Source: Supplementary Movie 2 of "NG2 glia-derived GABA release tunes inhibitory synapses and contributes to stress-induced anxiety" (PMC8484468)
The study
The authors use light to activate NG2 glia (oligodendrocyte precursor cells) carrying the light-gated cation channel channelrhodopsin-2 (ChR2), and test whether and how these cells signal to neurons in the mouse hippocampus.

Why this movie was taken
It is part of the work on vesicle release. A primary cultured NG2 cell from a newborn Pdgfrα-creER;ChR2-eYFP mouse was transfected with VAMP2-pHuji, a vesicle membrane protein fused to a pH-sensitive red fluorescent protein that brightens when a vesicle interior opens to the outside. TIRF microscopy lights only a thin layer at the cell's lower surface; the signal is shown in grey. Left panel: before blue light; right panel: after blue light (10 Hz, 60 s). Yellow dashed lines outline the cell. The description gives 25 s of live imaging at 20 frames per second (50 ms exposure). The printed clock reads 00:00 in both the first and last frames seen, so its use is uncertain. Scale bar 5 µm.

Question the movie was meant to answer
How do VAMP2-labelled vesicles behave near the cell surface, and does blue light stimulation make any difference?

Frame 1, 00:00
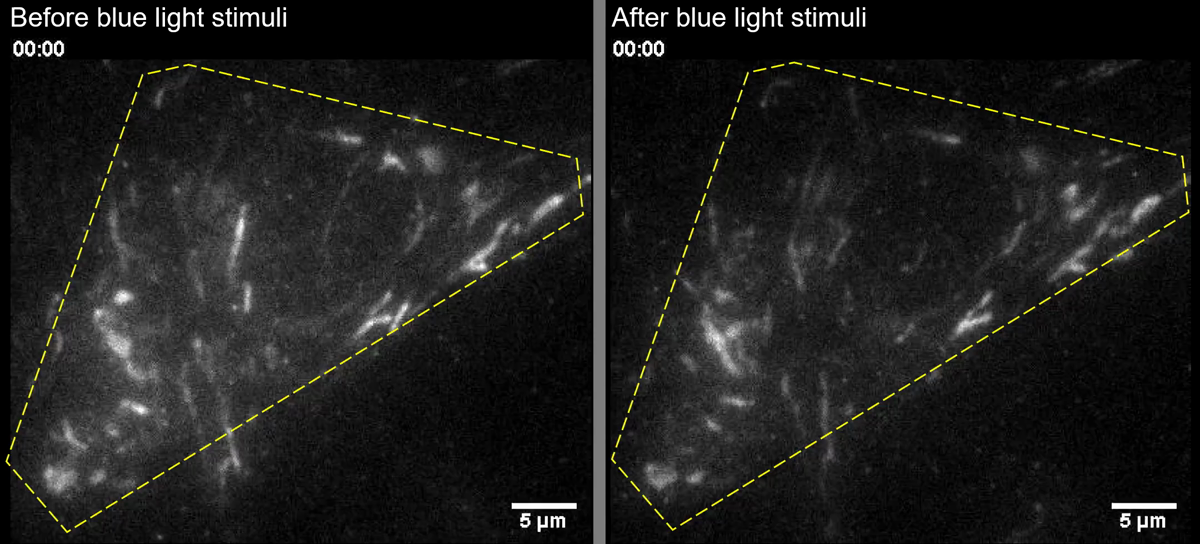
This NG2 glial cell carries VAMP2, the vesicle SNARE that pairs with plasma-membrane SNAREs to drive fusion, tagged on its lumenal end with pHuji. An acidic vesicle interior quenches pHuji; when a fusion pore opens to the neutral medium, protons escape and it brightens, usually followed by dimming as VAMP2 spreads in the membrane or is retrieved and reacidified. Blue light opens ChR2, letting in cations and depolarising the cell; the resulting calcium rise, through the channel itself or voltage-gated calcium channels, could trigger fusion. The experiment asks whether that pathway operates in this glial cell.

At the start of each recording, VAMP2 is already unevenly distributed at the cell's underside. It is concentrated in elongated streaks along one long edge and in clumps toward one corner, while much of the middle is dim. Many are micrometres long, too large for single small vesicles, so they are probably tubular endosomes, vesicle clusters, or membrane folds holding neutral-pH VAMP2. Many recur after stimulation, such as those along the long edge, so the cell's broad organisation persists. A bright central streak is missing afterwards and the clump near the opposite edge has changed shape, which could reflect trafficking, bleaching or focus drift. One frame cannot show fusion; that needs brief, local flashes over time.

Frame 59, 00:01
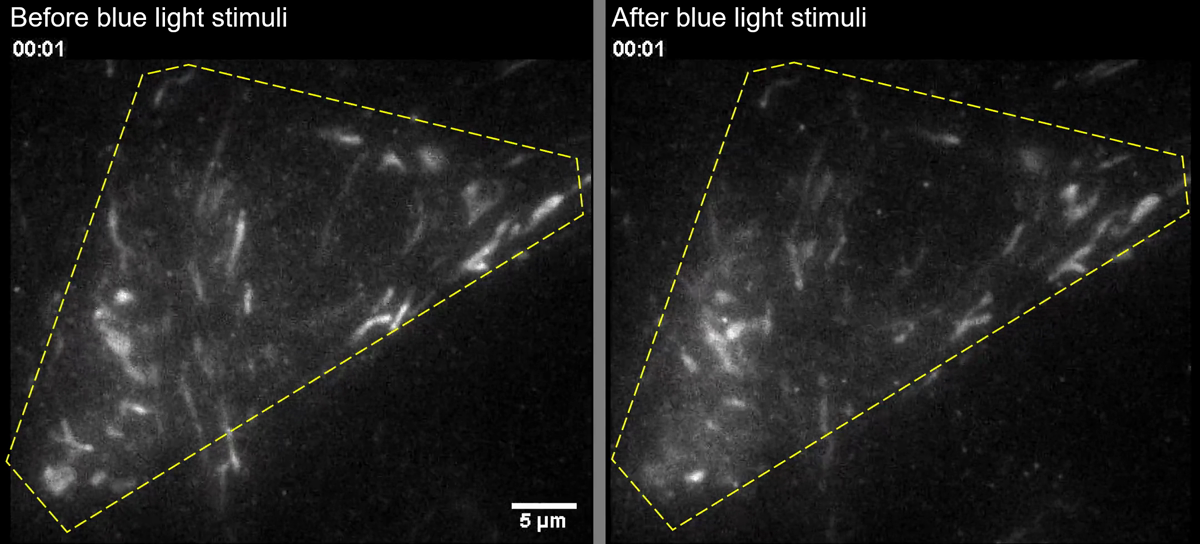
After stimulation, the VAMP2 pool on one flank of the cell is being redistributed, while the same flank before light stays nearly static. A diffuse VAMP2 haze builds gradually around the clumps there. Meanwhile the large clump in the nearby corner fades, its compact neighbour brightens, and a short streak beside the main clump sharpens. VAMP2 that reaches the surface by fusion and spreads through the plasma membrane would produce such a haze, but so would this flank settling closer to the glass. The slow, broad rise, with no clear flash leading it, does not separate the two.

A small punctum also appears early at the main clump and stays. It is probably a vesicle that arrived or opened there without quickly dispersing its VAMP2, rather than a brief full-fusion flash. Similar dots outside the outline urge caution.

The long-edge streaks hold their positions in both recordings, supporting relatively stable, larger membrane compartments.

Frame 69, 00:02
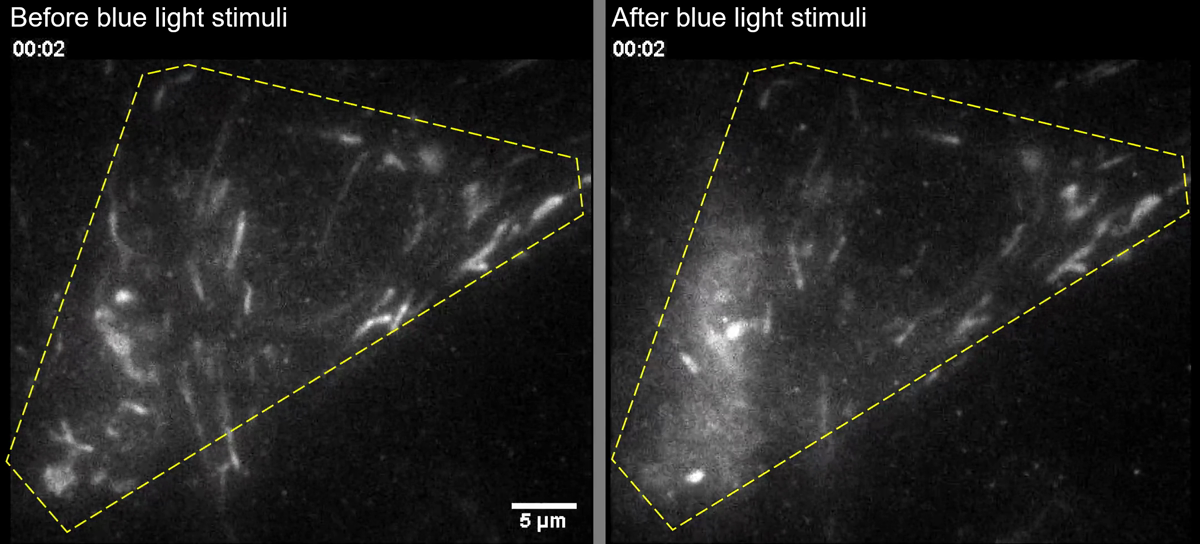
After light, VAMP2 signal keeps rising across the whole flank, and the haze now forms a band some 20 µm long, while the same flank before light stays nearly unchanged. The band brightens along its length almost together. A membrane protein typically diffuses only a micrometre or so per second, so VAMP2 spreading from a single fusion site could not fill it this fast. It would take many fusion sites, or this part of the cell moving closer to the glass.

The main clump's trailing arm and the small streaks below it lose definition in the haze, while its core, the nearby streak and the corner spot grow brighter. Settling alone should brighten all of them, so some compartments may be passing VAMP2 into the surface membrane, though the rising haze could also mask them. The small punctum persists without dispersing, so it still shows no full-fusion flash.

Before light, a faint ring-like compartment near the far tip loses its outer arc while the brighter body beside it stays, so these membranes remodel without stimulation too.

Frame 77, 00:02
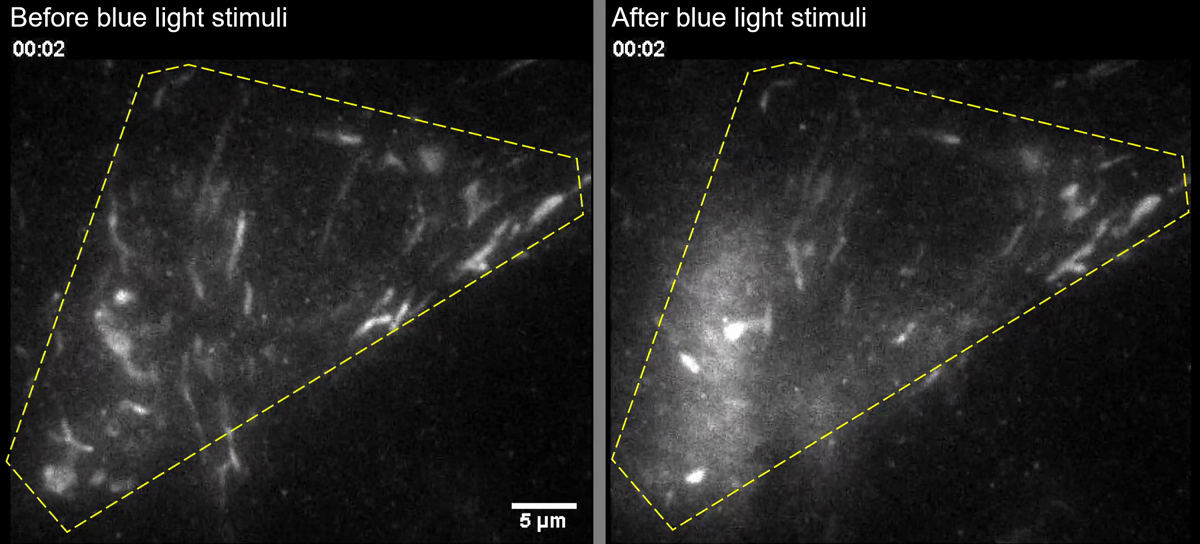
After light, the VAMP2 rise is no longer confined to the flank but advances across the neighbouring underside toward the long edge, while the original band continues to brighten. As this front arrives, compartments in its path blur into it: the thin vertical one near the long edge smears into a brighter local patch and is gone within about 0.2 s, and the forked long-edge streak nearest the flank widens, dims and dissolves, while those toward the far tip stay sharp. So the earlier note's stability holds only for the far-tip group.

Local brightening where a compartment is lost would fit tubular carriers opening to the surface and spreading their VAMP2 into the plasma membrane. They could also be moving out of the thin illuminated layer as the membrane shifts. No discrete flash precedes either loss, and the front crosses many micrometres in a few tenths of a second, so it is a change passing through the cell rather than VAMP2 diffusing from the flank.

The main clump's trailing arm is now gone, yet its core, the adjacent streak and the corner spot remain compact and bright, so any VAMP2 release is selective. Before light, one small compartment near the edge opposite the long one fades, but there is no haze.

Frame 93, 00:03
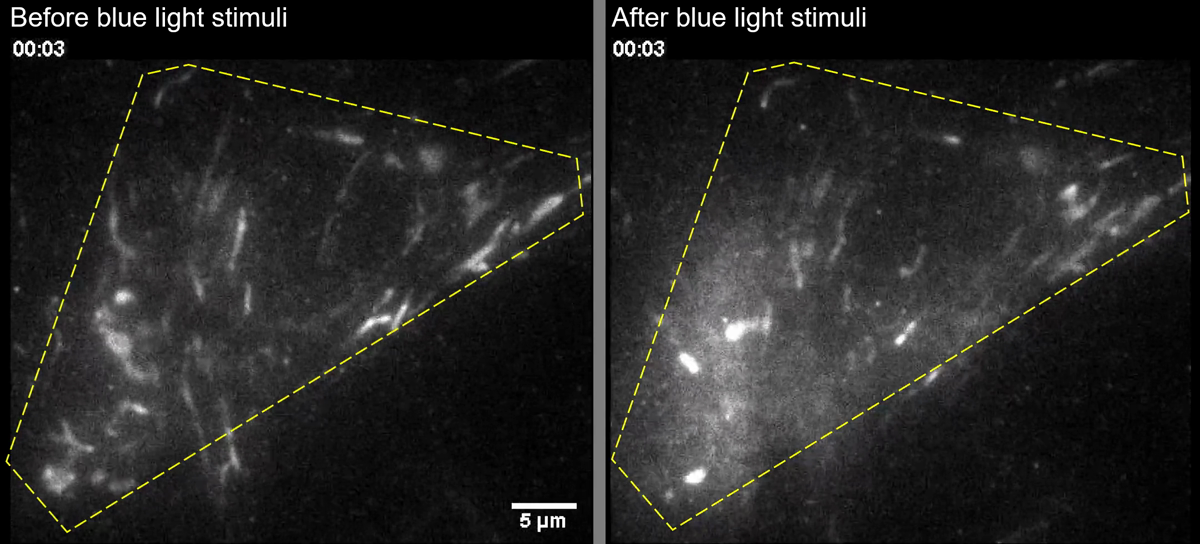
After light, the front of diffuse VAMP2 signal moves on through the cell. The flank band softens and loses some brightness while haze still rises in mid-cell and toward the far tip, so the rise has taken a little over half a second to travel from the flank to the tip region. VAMP2 spreading through the membrane would be far too slow to carry it that distance; fusion triggered in turn along the cell, or a moving zone of close contact with the glass, could.

The far-tip streaks, which earlier notes called stable, now also change: within about a third of a second, the bright bars along the long edge dim, blur and begin to break into fainter pieces as the haze reaches them. Meanwhile, a short mid-cell compartment near that edge brightens and sharpens, and a faint hook-shaped one becomes clearer nearby. Opposite changes in different places argue against a uniform focus drift. They fit tubular compartments moving into and out of the thin illuminated layer, with fusion possible where bars fade.

The sharpened compartment stays compact, without the flash and spread of full fusion. The main clump and corner spot also persist. Before light, the bars remain crisp and only faint remodelling occurs.

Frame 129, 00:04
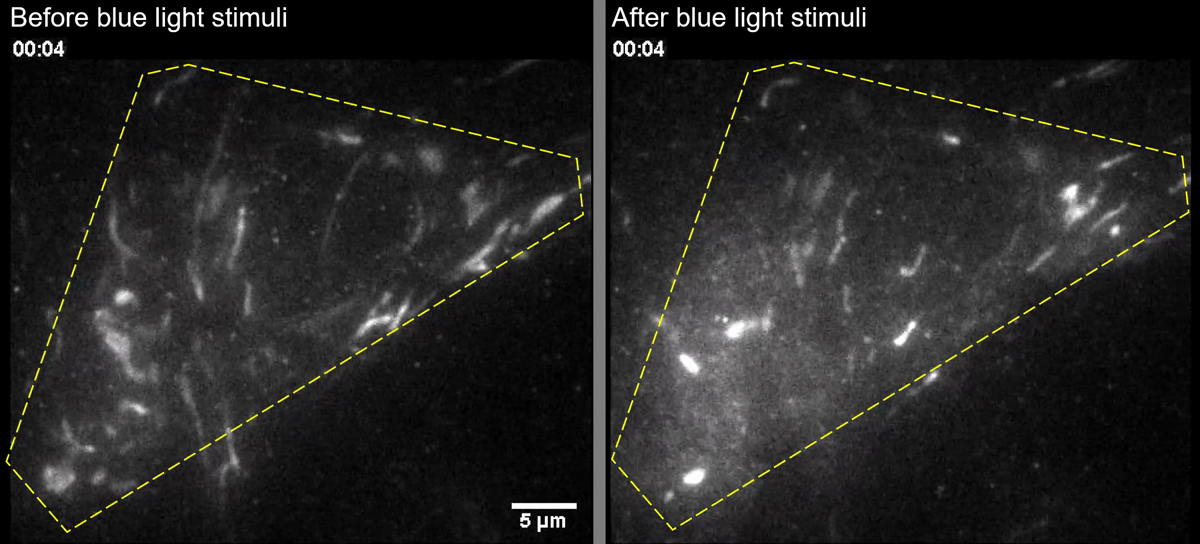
After light, the diffuse VAMP2 pool drains from the flank: over about a second the haze falls steadily, leaving a fainter, more even veil. Retrieval and reacidification of VAMP2 usually take many seconds, so sideways spread in the membrane, loosening contact with the glass, or bleaching explain this better. The flank's compact compartments stay bright, although saturation could hide a modest loss.

Near its edge, a single punctum appears abruptly and fades in place within a fraction of a second. This is the best candidate yet for a vesicle opening and losing its VAMP2, but no spreading halo is resolved, and a vesicle briefly entering the illuminated layer could look the same.

Other compartments gain signal without dispersing: the mid-cell one near the long edge lengthens, and toward the far tip a compact spot and a short streak emerge as the old bars dissolve. This looks like tubule remodelling or movement toward the membrane. Before light, the flank and bars hardly change.

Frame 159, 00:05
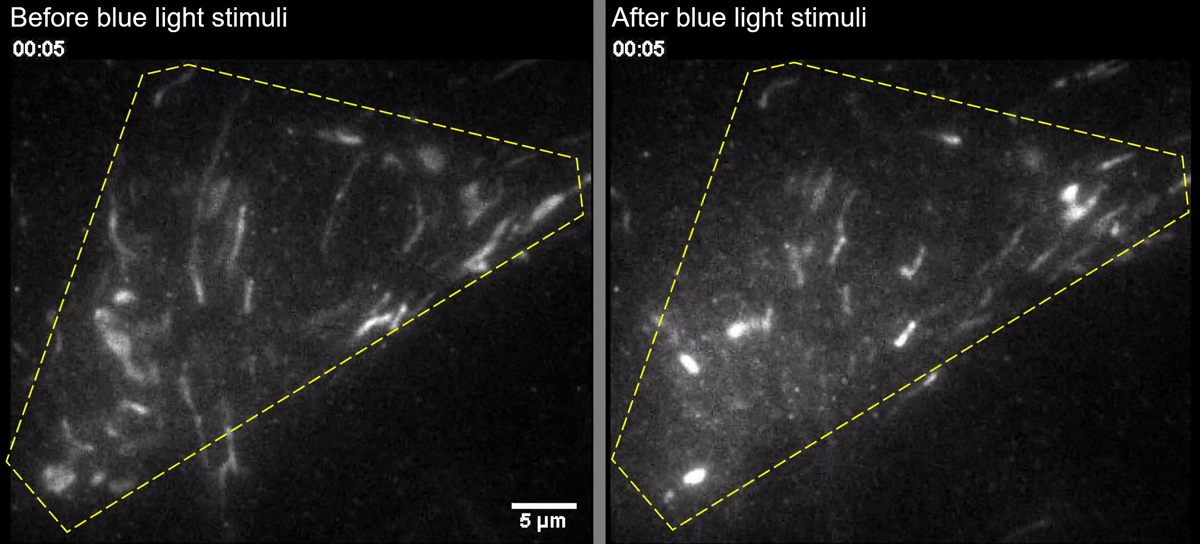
After light, the flank's diffuse VAMP2 pool keeps thinning while the compact compartments hold their signal. The haze falls through the interval, fastest near its end, and leaves a grainy veil dotted with faint spots, while the main clump, its neighbouring streak, the corner spot and the mid-cell compartment stay bright and in place. General bleaching or whole-cell lift-off should dim these too, unless saturation hides it. Loss of the diffuse pool by sideways spread therefore fits better, although local loosening from the glass remains possible.

Between the flank and the long edge, a small punctum that has sat at the same spot since about 00:01, apart from a short gap just before this interval, stays in place throughout. It is probably a vesicle held near the membrane, since it neither flares nor spreads. The long-lived punctum beside the main clump becomes hard to make out only at the end, without a visible halo.

Toward the far tip, the compact spot that had just emerged dims, and faint parallel streaks become clearer along the long edge, so tubular compartments are still remodelling there. Before light, the network barely changes.

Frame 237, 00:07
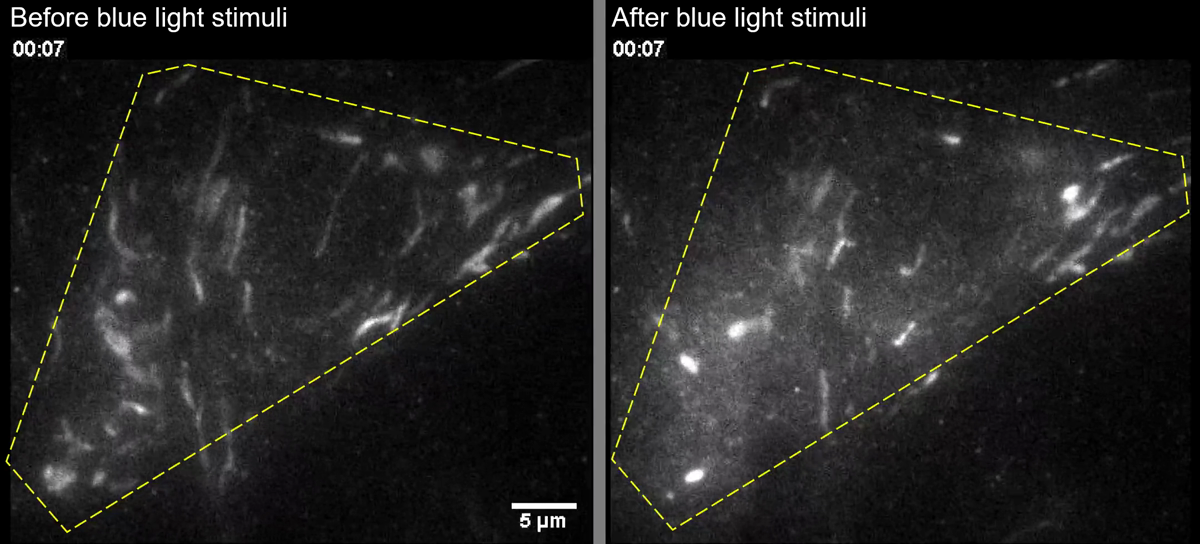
After light, the diffuse VAMP2 pool refills. The flank haze stays low until about 00:07, then climbs over the last second, starting at the flank and reaching the long edge and then mid-cell a few tenths of a second later, and more weakly the far tip. Bleaching alone cannot explain a signal that falls and then returns. A second bout of fusion at many sites could supply new surface VAMP2, but the underside settling back toward the glass also fits, and no flash leads the rise.

A thin vertical compartment near the long edge also re-forms, close to where one blurred away earlier, and the far-tip bars that had dissolved come back in nearly their old positions and shapes. That makes it more likely that those compartments left the illuminated layer and returned than that they emptied by fusion. The bright mid-cell compartment and its hook-shaped neighbour dim without halos while the haze is low and begin to recover as it refills, so part of their signal may follow the same local change in membrane position. A few faint streaks between mid-cell and the tip bars fade instead, so the change is not uniform.

Before light, the compartments keep their layout, with modest fading and no comparable haze.

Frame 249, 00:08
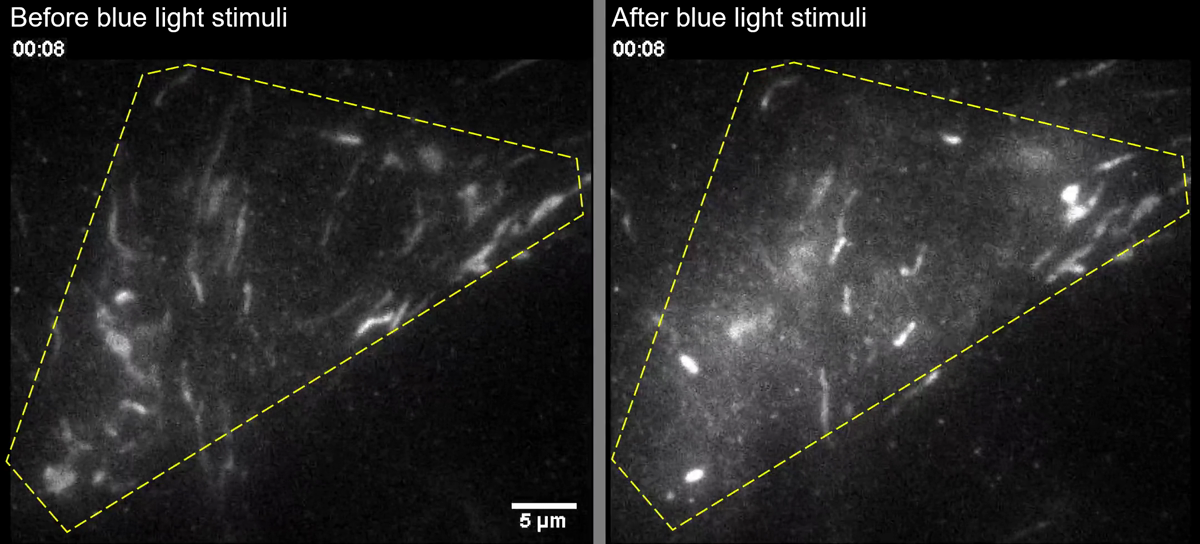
After light, three separate VAMP2 compartments blur into spreading signal within about 0.3 s of one another. A V-shaped one in mid-cell loses its outline inside a growing cloud; a soft rounded one toward the far tip, present from the start, brightens and swells into a broad patch; and in the last tenth or two of a second the main clump's core begins to dim and soften, having held through the earlier haze wave. Brightening around a compartment as its outline is lost fits compartments opening and spreading VAMP2 into the surface membrane. No sharp flash precedes these changes, however, so movement of the membrane within the illuminated layer remains possible.

The clump and the rounded compartment lie about 26 µm apart, too far for VAMP2 to have diffused between them in this time. They need separate sources or a change sweeping the underside, and a general rise in haze across mid-cell accompanies them.

The hook-shaped compartment and the bright mid-cell one brighten again as the haze rises, so their recent dimming was probably reversible movement rather than emptying. The flank streak and corner spot stay compact. Before light, one thin strand fades, but the network otherwise holds and no haze forms.

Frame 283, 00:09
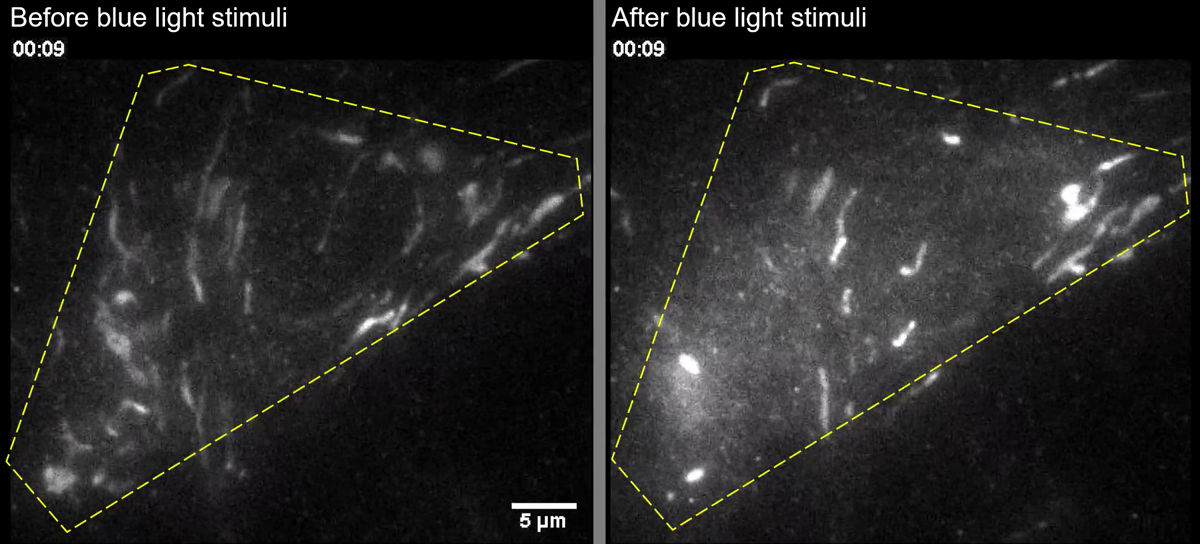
After light, the NG2 cell spreads VAMP2 from several places through its surface membrane. The main clump's core disappears within the first half second, its soft remnant merging with the cloud left by the V-shaped mid-cell compartment into a broad band that evens out and fades over about a second. The rounded patch toward the far tip disperses too. None re-forms as a compact structure, while neighbouring compartments stay sharp. This favours these compartments having opened over simple loss of focus, although a local retreat from the illuminated layer is not excluded.

At the very end, a new VAMP2 cloud about 4 µm wide appears on the flank, directly beside the persistent bright streak, in less than a tenth of a second. Its abrupt, local onset makes it a good candidate for fusion. It is too wide for one small vesicle to fill by diffusion so quickly, so a large compartment or several vesicles may be involved. The streak itself remains intact, so the source is uncertain, and local settling is possible.

Before light, the compartments hold their layout without such clouds.

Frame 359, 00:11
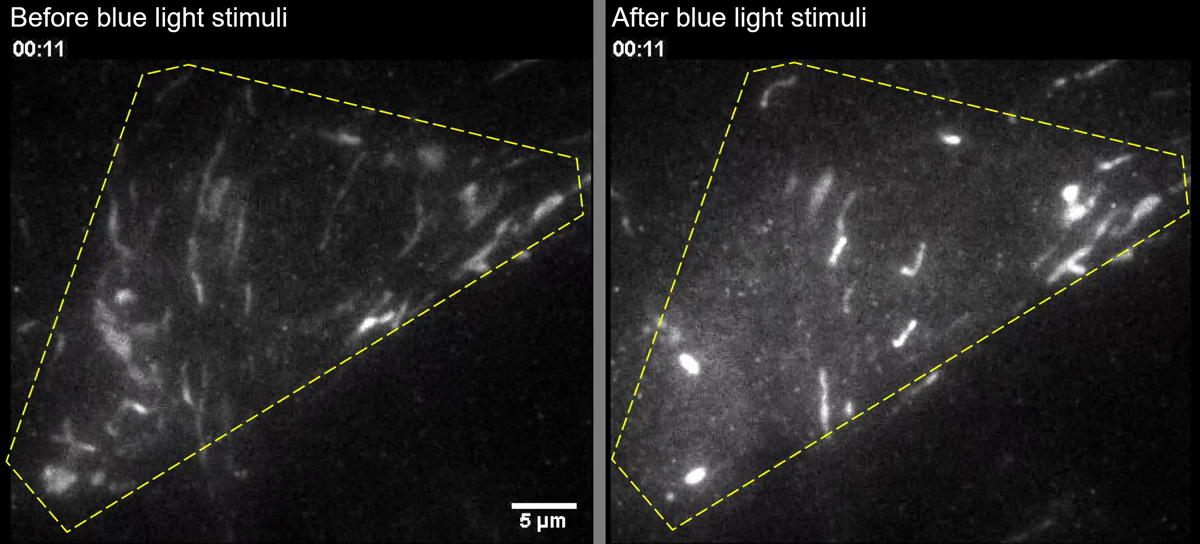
After light, the new VAMP2 cloud on the flank opens like a local release site but spreads faster than a membrane protein should. It is brightest within a tenth of a second, then its peak halves as it widens from about 4.5 µm to about 10 µm in half a second, and it evens into a faint veil over the next two seconds. A rapid onset followed by spreading and decay makes this the most fusion-like event so far. The widening corresponds to more than 10 µm² per second, however, against roughly 0.04 to 0.13 µm² per second for two receptors in the underside of macrophages (PMC7652837), and the cloud's total signal keeps growing as it widens. Several nearby fusions, or a shift in contact with the glass, probably contribute. The streak beside the cloud and the corner spot stay compact, so focus loss is unlikely, but both are at the top of the display range, so a partial loss from the streak would not show.

Elsewhere VAMP2 builds up in compartments that do not disperse: the thin vertical tubule near the long edge, the small spot beside it and the far-tip bars all brighten, while a short mid-cell compartment fades without a halo. Before light, compartments remodel slightly, but no cloud forms or spreads.

